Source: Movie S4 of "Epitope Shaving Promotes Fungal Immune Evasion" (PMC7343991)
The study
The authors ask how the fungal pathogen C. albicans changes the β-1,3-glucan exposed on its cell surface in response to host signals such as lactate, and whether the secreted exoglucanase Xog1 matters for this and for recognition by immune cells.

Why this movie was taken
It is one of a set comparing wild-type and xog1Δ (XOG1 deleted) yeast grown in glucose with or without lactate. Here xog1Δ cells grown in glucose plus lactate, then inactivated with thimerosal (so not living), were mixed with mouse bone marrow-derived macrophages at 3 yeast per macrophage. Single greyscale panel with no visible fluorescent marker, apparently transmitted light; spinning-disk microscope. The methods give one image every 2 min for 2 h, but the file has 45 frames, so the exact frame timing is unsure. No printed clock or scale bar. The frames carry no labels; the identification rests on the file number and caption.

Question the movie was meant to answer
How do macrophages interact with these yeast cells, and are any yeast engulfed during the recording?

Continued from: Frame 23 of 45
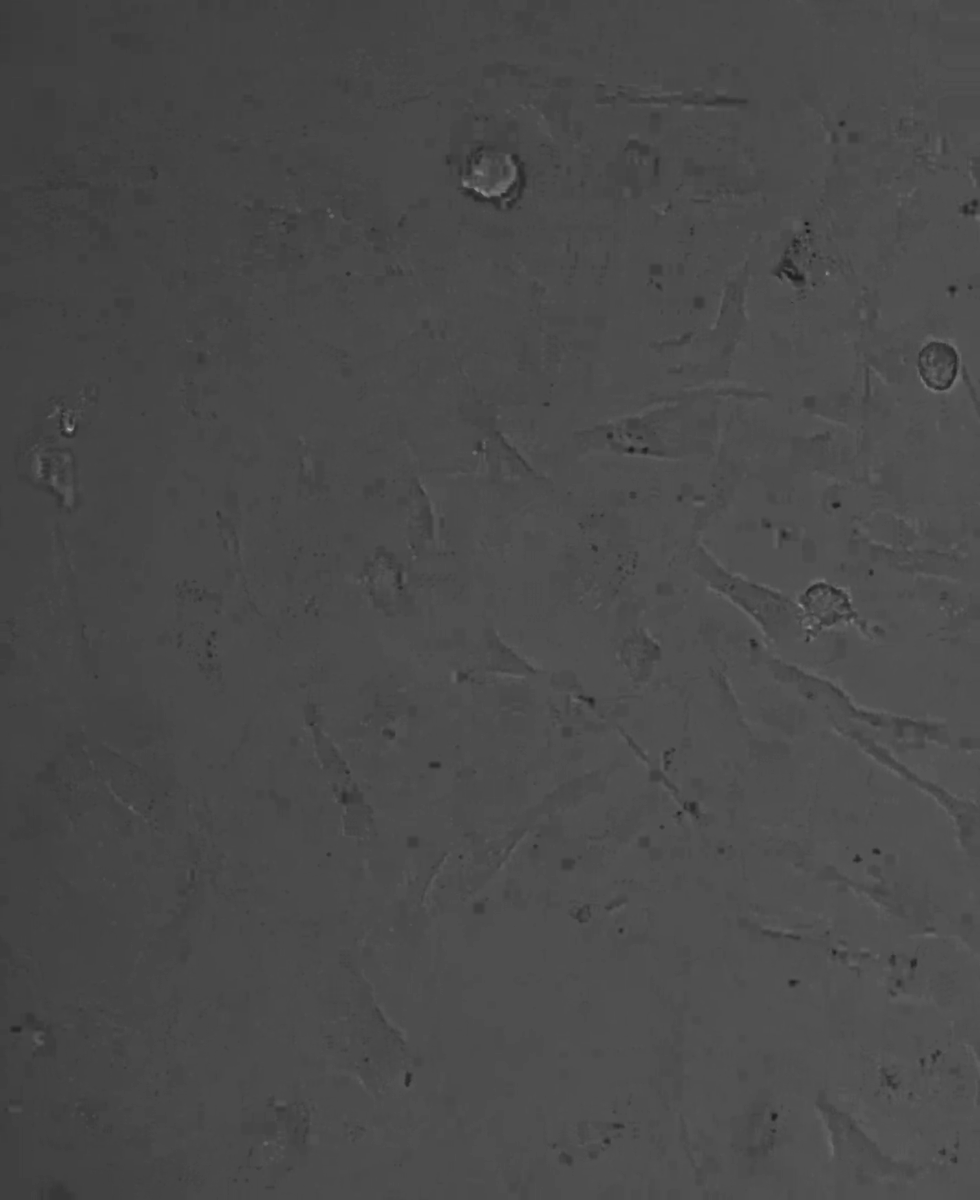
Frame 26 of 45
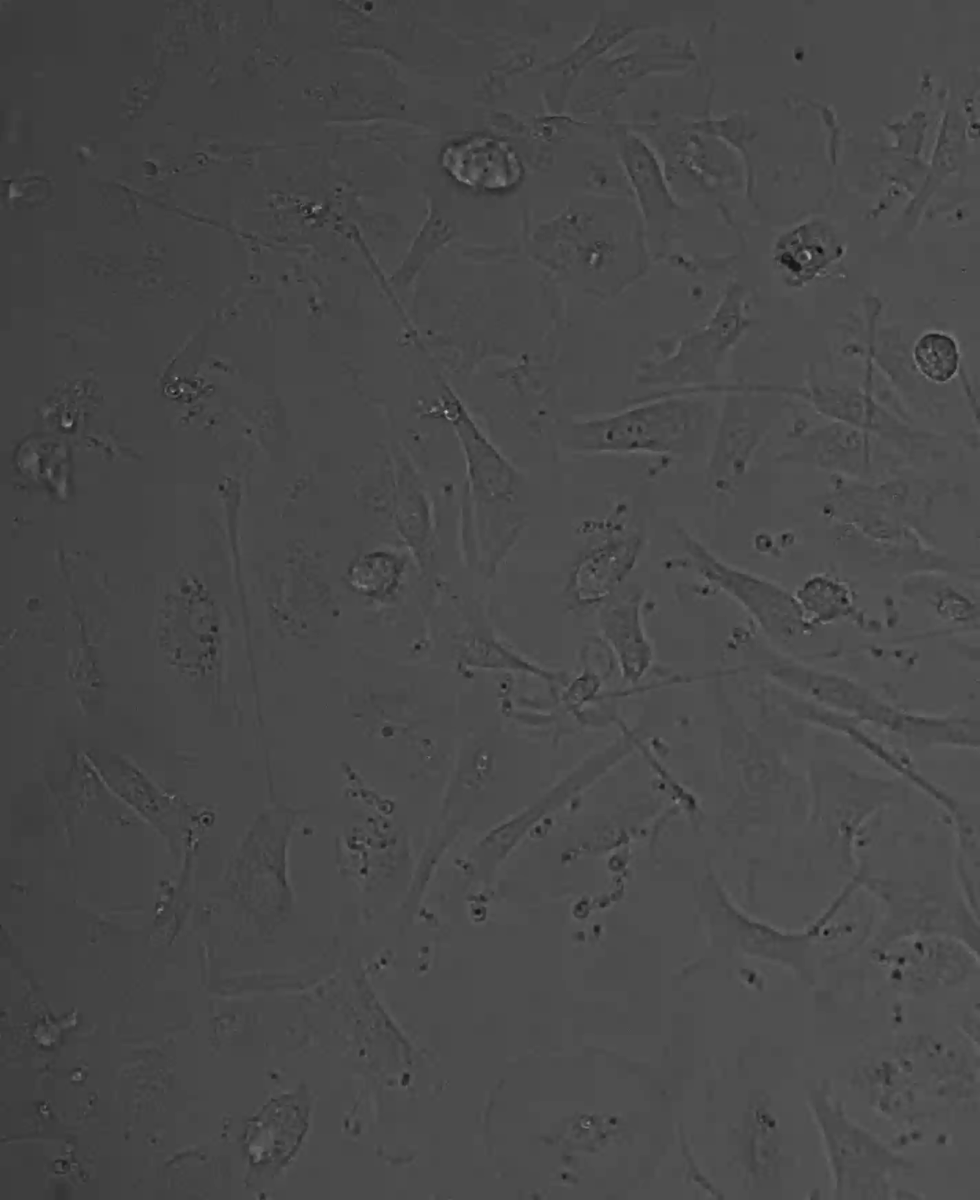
Most macrophages are still spread and attached, with long tails and thin edges visible again across the field. Their return is abrupt because the video file renews the whole picture at this point; this was not simultaneous spreading, and several frames of real movement may appear here at once.

The spindle macrophage still carries about five round bodies inside its wedge-shaped tip, in nearly the layout they had before detail was lost, including the two along the lower edge. Cargo this stable favours phagosomes over loosely attached yeast. Other yeast lie just outside its lower edge. A yeast cluster, probably the earlier strip, now sits close to the upper edge of an oval macrophage. The slender process on the branched cell no longer ends in an obvious yeast, and whether it was lost or drawn in cannot be told.

A compact macrophage farther up shows dark and bright bodies within a rounded outline. These include a hard-edged dark rod that has lain at this spot among round bodies since the start. They were therefore gathered before the recording, and the rod, darker and longer than most yeast, may be debris.

The large rounded cell near the top puts out a small projection and then becomes oval, probably cortical actin remodelling or blebbing. Free yeast remain in open gaps, so capture is still incomplete.

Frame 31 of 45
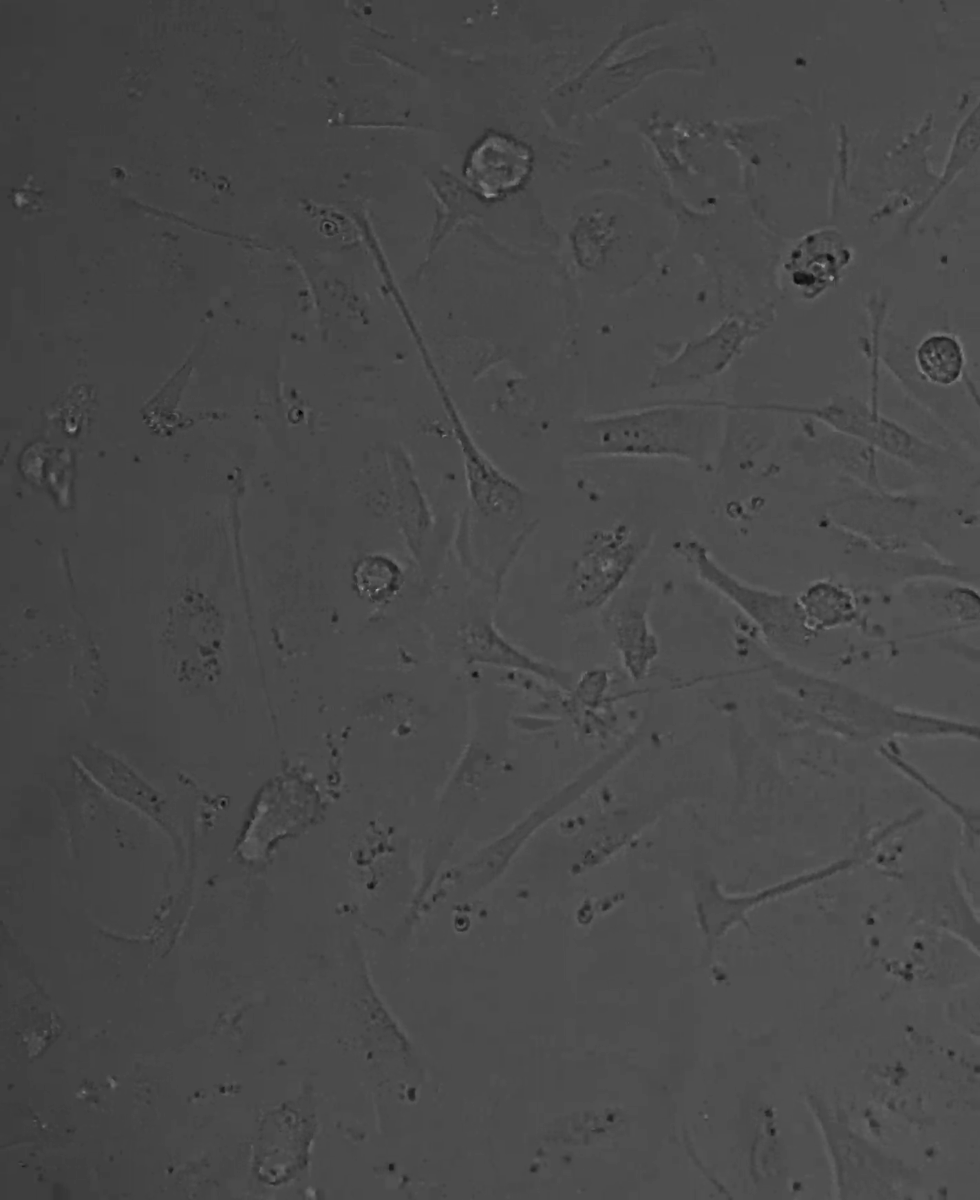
The macrophages are still gathering yeast. An oval macrophage below the spindle cell's tip extends toward the cluster beyond its upper edge until the yeast lie against that edge. They are touching but not enclosed, and the dark bodies deeper in its mottled interior were there before contact, so this is capture at the surface and not yet uptake.

Contraction is also conspicuous. A broad, thin macrophage draws up within about one frame into a thick, ruffled body beside a string of yeast, probably by actomyosin contraction with fresh ruffling, though uptake is not visible. Farther inward, a dark straight process with yeast at its tip shortens slowly, then collapses and is gone about two frames later. Dark bodies lie near its base afterwards, so it may have brought the yeast back, but the collapse is too fast to follow them.

The spindle macrophage keeps its round bodies in the same layout, supporting stable cargo. The compact one near the top also keeps its contents, but these were present from the start. The large rounded cell changes shape repeatedly, then abuts a thin neighbour. Free yeast lie in small uncaptured groups, probably assembled by drift.

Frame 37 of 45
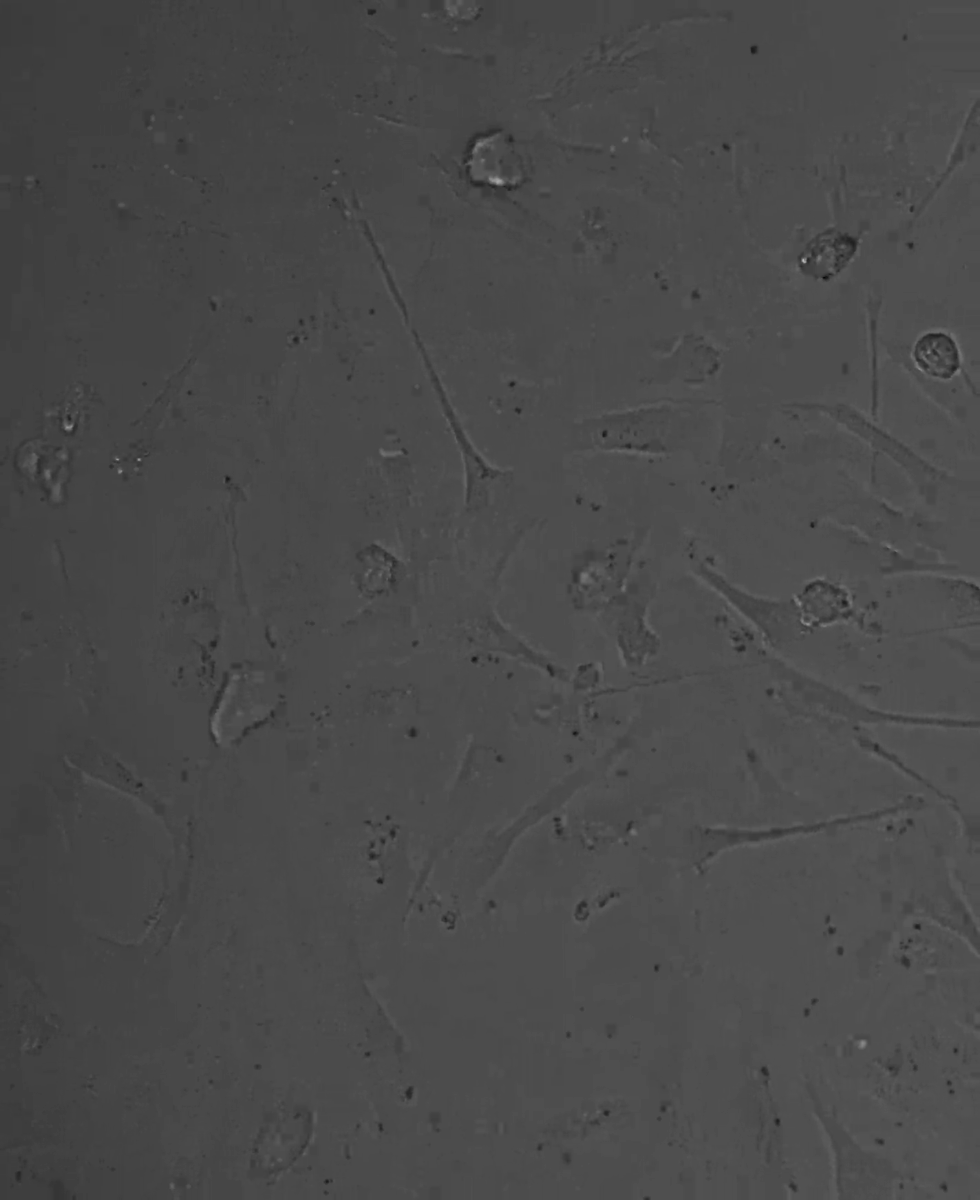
The oval macrophage gives the clearest sign of continuing uptake. The row of yeast along its upper edge swings inward, and late in the interval dark bodies lie within the cell's outline with few left beyond it. This fits a cup advancing around them, although yeast pulled onto the upper surface would look alike.

The compact macrophage near the top turns over its contents without gaining new ones. Its dark rod travels along the lower side from one flank to the other while the cell shrinks from round to a small oval. Rotation of the whole cell explains this as well as churning of its cytoplasm. The largest bodies then become indistinct; a turn or fading picture detail explains this better than digestion in so few frames.

The ruffled macrophage that drew itself up earlier briefly touches the yeast string, then crawls away and leaves it behind without visible uptake. It moves less than one yeast length per frame at first and more than two by the end, as if it had released its rear adhesions. A neighbour of the compact cell withdraws its tapered end and rounds into a crescent, and a forked macrophage straightens as its side branch retracts, probably by actomyosin contraction. Free yeast still lie in the gaps, so capture remains selective or limited by contact.

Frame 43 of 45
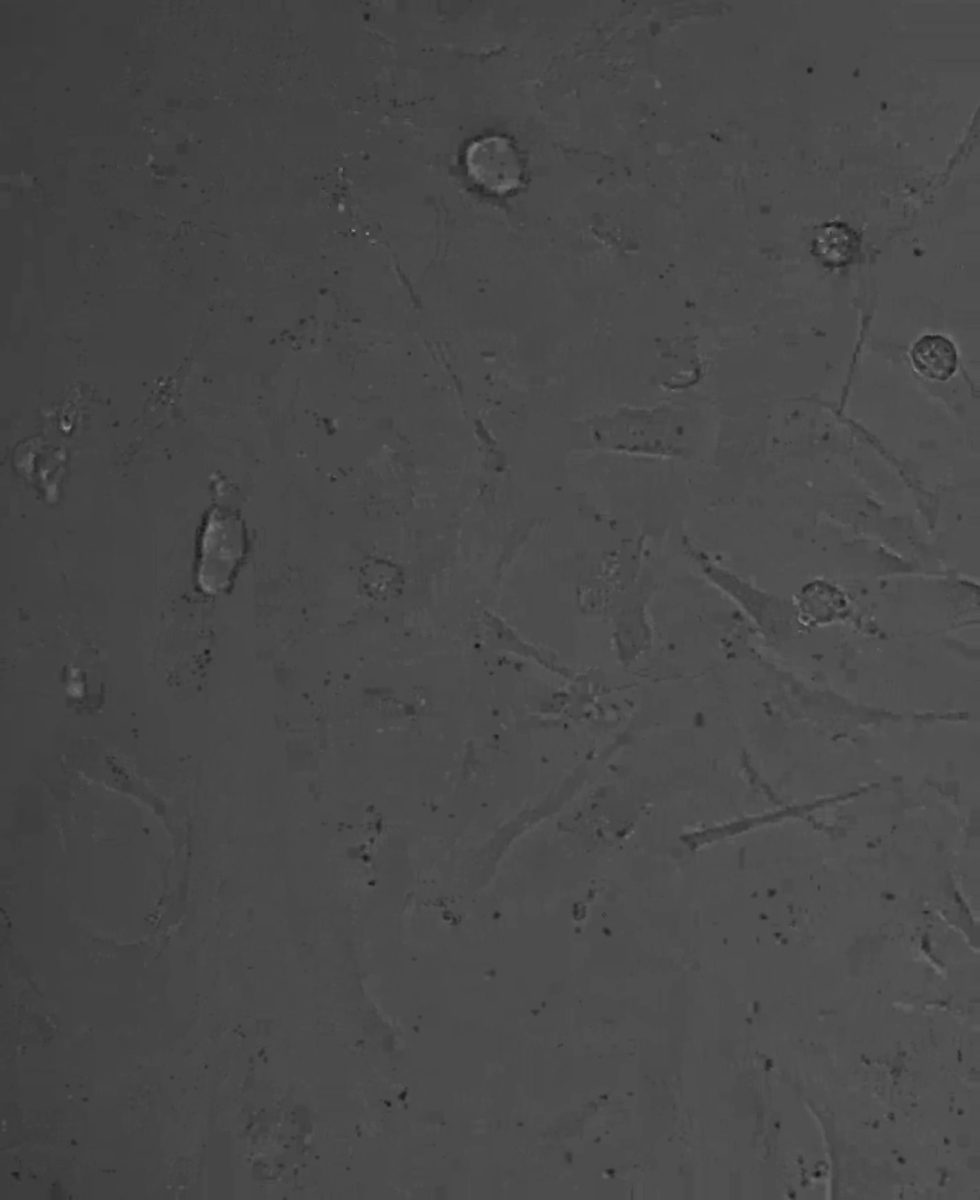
The ruffled macrophage continues to crawl fast and then stops, showing that contact alone does not guarantee capture. For the first few frames it covers more than two yeast lengths per frame along a thin process, either its own leading extension or a neighbour's tail; it then almost halts and becomes a smooth oval with a small projection ahead. Actin-driven protrusion and rear contraction probably power this. It carries no obvious dark bodies. Those beside its path belong to a spread, granular macrophage that has held a ring of dark granules since the start, so such granules are not by themselves proof of swallowed yeast.

The compact macrophage blurs and then reappears as a small, round, mottled cell. This suggests a turn or lost detail, not digestion, and its individual bodies can no longer be followed. Two other rounded cells, one beside a long spindle macrophage, stay in place with mottled interiors. They have looked much like this since the start and no yeast was seen to enter them, so their contents are more likely their own vesicles or cargo taken earlier.

A slender process pivots at its far end, probably pulled by changing adhesions. Fine tails fade again across the field as picture quality falls, so their loss is not evidence of retraction. Free yeast still drift uncaptured.

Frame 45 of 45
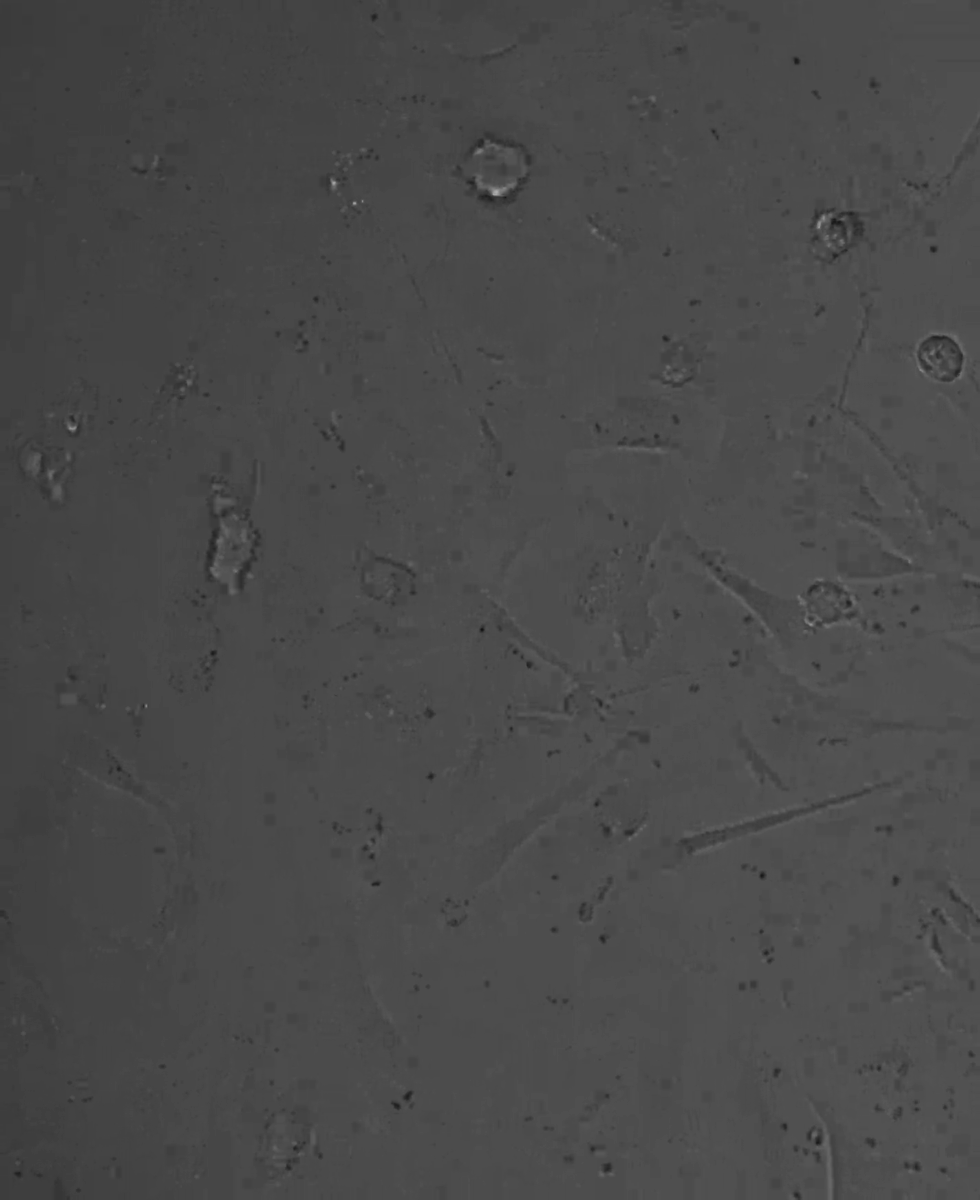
The macrophages stay active to the end, with edge remodelling the main change and no new engulfment visible. The stalled macrophage loses its smooth oval outline: it narrows, becomes ragged, draws out a short tail behind and raises a thin spike beside its leading projection. This fits renewed ruffling and rear contraction as it tries to advance, with no yeast obviously inside it. The large rounded cell near the top also becomes angular and ruffled, probably through cortical actin activity.

The compact macrophage turns irregular, with contrasting bodies and fine extensions, so its contents still cannot be matched to earlier ones. The two rounded cells are unchanged, which says they are inactive here and not that they have fed. The spindle macrophage still shows several dark bodies in its tip, and because these were seen to arrive from outside they remain the best evidence for phagosomes. Many yeast still lie free, and one small chain has reoriented in a gap.

Overall, the movie supports contact and probable uptake of some xog1Δ yeast, but neither shows phagosome closure nor tests whether losing Xog1 increased it.

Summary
Macrophages search by extending and retracting actin-rich processes, and can hold yeast through receptors such as Dectin-1, which binds β-1,3-glucan. Because the yeast are killed, they contribute surface ligands but no growth or movement of their own. In frame 1, yeast already touch or overlap some macrophages. In frames 1–3 a yeast chain slides outward over the long-tailed macrophage, so it lies on the surface. In frames 4–7 the spindle macrophage takes an oval yeast and neighbouring bodies into its tip, and in frames 7–12 it pulls further yeast off the long-tailed cell. About five bodies then travel with its retracting tip (to frame 18) and keep nearly the same layout to about frame 35. A thin process reels yeast in to the long-tailed cell's tail by frame 12. An oval macrophage meets a yeast cluster (frames 26–31) and appears to draw it inside its outline (frames 32–36). One ruffled macrophage contracts at frame 30, crawls away without obvious yeast and stops near frame 42. Many yeast remain free at frame 45. At 2 min per frame the recording would span about 88 min; if it covers the stated 2 h, frames are about 2.7 min apart.

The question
The movie answers this partly. It shows clearly that macrophages probe, touch, hold, take from one another and sometimes lose xog1Δ yeast. Engulfment is probable in the spindle macrophage, whose bodies are seen arriving from outside (frames 4–12) and staying with the tip, and possible in the oval cell (frames 32–36). The compact macrophage and the two mottled rounded cells are weak evidence, because their contents or texture were present from frame 1. No frame shows a cup closing, and transmitted light cannot separate internal yeast from surface-bound yeast. Picture detail falls toward frame 25 and again toward frame 42 through video compression, which prevents a reliable count. Without wild-type yeast here, the movie cannot show whether losing Xog1 changes uptake.

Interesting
Macrophages may compete for prey. The spindle cell strips yeast from the long-tailed cell (frames 7–10), perhaps because it engaged more receptors or because an exposed end of the chain faced it. In other work, such macrophages bound yeast most often at bud scars and septal junctions, where glucan is most exposed (PMC9765427). The transfer is fairly clear, its cause unknown. Glucan-stained yeast with F-actin imaging could test it.

Holding and engulfing may be separable steps. The spindle cell takes yeast in within two or three frames of contact, whereas a slender process holds yeast at its tip from frame 1 to about frame 23 without visible uptake, and another carries yeast at its tip for many frames before collapsing (frames 29–31). Too few receptors may engage at a thin tip. Confidence is moderate. Dectin-1 and F-actin reporters, with receptor blockade, could test this.

Macrophages differ in response. One ruffled cell touches a yeast string and crawls away, speeding up about threefold (frames 31–40). It may lack firm contact, have low receptor levels or already be full. The difference is fairly clear, its cause unknown. Tracking many cells with labelled yeast and an outside-only stain, then staining each for Dectin-1, would help.

